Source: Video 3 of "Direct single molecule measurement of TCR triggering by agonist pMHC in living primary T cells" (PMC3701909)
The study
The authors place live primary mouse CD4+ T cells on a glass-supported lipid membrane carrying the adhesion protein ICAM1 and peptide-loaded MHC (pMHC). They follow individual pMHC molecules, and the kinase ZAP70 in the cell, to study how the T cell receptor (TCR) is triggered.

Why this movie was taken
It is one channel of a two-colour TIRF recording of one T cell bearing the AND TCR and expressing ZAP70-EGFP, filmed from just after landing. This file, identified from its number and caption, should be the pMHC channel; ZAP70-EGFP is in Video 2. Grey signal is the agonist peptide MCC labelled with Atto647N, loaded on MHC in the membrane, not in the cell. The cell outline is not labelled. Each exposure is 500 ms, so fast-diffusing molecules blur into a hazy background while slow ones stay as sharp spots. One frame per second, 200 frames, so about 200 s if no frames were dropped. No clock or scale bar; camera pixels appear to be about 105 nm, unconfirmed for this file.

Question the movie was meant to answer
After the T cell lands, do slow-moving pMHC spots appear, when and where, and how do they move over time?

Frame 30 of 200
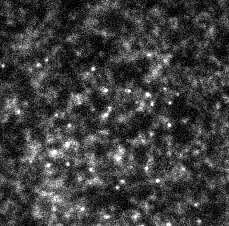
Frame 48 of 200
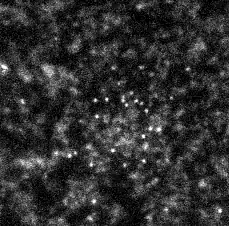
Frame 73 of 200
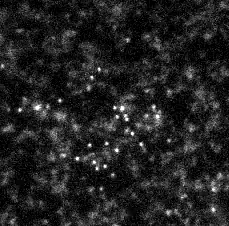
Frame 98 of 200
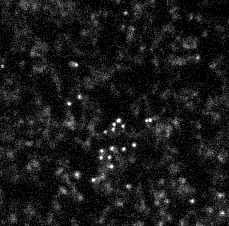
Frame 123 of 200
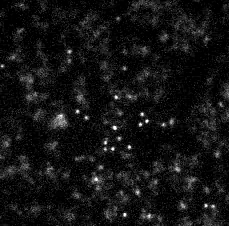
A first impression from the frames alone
Sharp slow pMHC wander in the lower-right corner without moving toward the cell centre. Seen: in the sampled frames from about 40 to 103, a sharp pMHC keeps reappearing within a patch a few spot widths across near the lower-right corner. A second one lies inward of it from about frame 80 to 126. Both shift irregularly by one to several spot widths between sampled frames, reverse direction, and make no net progress toward the convergence point. They look slower than the haze but more mobile than the ligands under the cell. The notes do not describe them. Inference: these may form a third mobility class that needs no TCR under this cell, such as aggregated or multiply anchored MHC, ligand in a confined bilayer domain, ligand under a second unseen cell, or ligand on a membrane remnant. If the class is common, sharpness in a 500 ms exposure overcounts TCR binding.

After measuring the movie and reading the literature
Slow ligand molecules also wander outside the cell
In one movie, 18 tracks of labelled ligand outside the T cell stayed sharp but drifted at random, about 14 times slower than ordinary free ligand, so a sharp spot alone does not prove receptor binding; why they are slow is untested.

T cells on a ligand-bearing membrane are read with a simple rule: at half-second exposure free ligand smears into haze, so a sharp spot is ligand held by the T cell receptor. The first reader noticed sharp corner spots that did not travel to the cell centre. The controls that would settle their cause (no cells, null peptide at this frame rate, unclipped brightness) are not available, and this is one field.

The spots are real. They persist frame by frame. After frame 60, 18 tracks of eight or more frames lie outside the GFP footprints, 8 of them with 15 or more points; five haze-matched simulations of free ligand gave 0-2, and none of 15. Earlier, the haze is dense enough to produce chance tracks, so the early part stays doubtful. Mean squared displacement rises nearly in a line for ten seconds, D about 0.03 um2/s, against the paper's 0.44 for free ligand. There is no inward drift, 8 of 18 inward, while ligand under the cell moves in at about 0.022 um/s.

Parts of the original reading fail. They are not confined, and not peculiar to the corner. The companion channel shows a second bright cell at the bottom edge until about frame 106. That cell does not explain everything: 8 of 18 tracks stay over 10 px from any GFP throughout.

The cause is inferred. Aggregated or multiply anchored MHC is my best guess, about even odds; the paper reports rare dimers. Against it, 14 of 18 tracks lie on ground that a cell had covered, and detections are moderately enriched near cell edges, so remnants of retracting cells are a serious rival. Only 4 of 18 lie on never-covered ground. A cell without GFP is not excluded.

The paper describes two unambiguous classes and does not discuss this one. Its figures show some of it: circled spots outside the outline, five circled null-peptide spots, a small cell-free tail. Fig. 4A seems to plot a few peripheral tracks, not the corner group; registration is too good to matter. Several mobility fractions are well known in supported bilayers, and another group already calls binding from track extent.

What remains is a modest caveat, a new case of a known kind: in this field sharpness alone is not specific to binding. The overlap with tracks under the cell (21% above D 0.015) means mobility would separate them only partly, and an effect on dwell times was not tested.

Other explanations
1. Ligand on cell remnants, ectosomes or invisible thin processes left by retracting cells (about 28%). For: 14 of 18 tracks after f60, or 16 of 20 overall, lie on previously covered ground, although covered and never-covered areas are similar in size; 192 of 284 detections (68%) lie within 25 px of a GFP edge against 50% of the area. Against: 4 of 18 on never-covered ground; tracks not independent; haze and light lower on never-covered ground; no GFP marks them.
2. Bound to TCR under the second cell (about 10%, corner only). For: that cell is there, and some corner detections at f38-64 and f92-105 lie near its edge. Against: after f105 the corner spots sit a median 54 px from any GFP; motion random, not inward. A cell without GFP is not excluded.
3. Free molecules caught by chance (about 5% after f60). Against: 18 real against 0-2 simulated. It can explain many early detections.
4. Confined bilayer domain (about 5%). Against: linear MSD and many sites.
Channel misregistration is too small to matter: the paper reports under one pixel across most of the field, and 8 of 18 stay over 10 px away.

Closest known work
Nearest opened: PMC4021860 (passages), an Atto647N lipid in a mica-supported DOPC bilayer; multiple diffusing fractions are common, and aggregates, contaminants and defects are named as sources of error. Left as new: only that a slow Brownian ligand fraction appears in this pMHC assay's own movie, with D and a count.
PMC3701909 (opened): same data; plots some outside spots and reports rare dimers, does not analyse a slow unbound class.
PMC9718779 (passages): same group's assay; free pMHC D 0.55; a sharp spot is taken as pMHC:TCR.
PMC12354883 (passages): MCC-IEk sensors; calls a ligand bound from the enclosing circle of its track, below 0.35 um/s^0.5; a track-extent criterion, which I did not apply here.
PMC6023006 (passages): bilayer diffusion review; cites additive drag from bound lipids, title only seen.
PMC6748831 (one passage): ectosomes left behind on bilayers; no mobility data seen.
PMC2253636, PMC10626418: listed in search, not opened.

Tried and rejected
Confinement: rejected, MSD linear to 10 s. Chance free molecules: rejected after f60 (18 against 0-2); not rejected before. Corner-specific effect: rejected. Brightness test for dimers: inconclusive, clipping and uneven light. Preference for vacated ground (14 of 18): kept as a hint that speaks against a pure bilayer origin. Fast tracks under the cell (21% above D 0.015): not counted as false TCR binding, because some lie at edges and linking in crowded areas is unsafe. Video 1 as a repeat: too few frames. Ten searches of open papers found none describing this subclass in this assay.

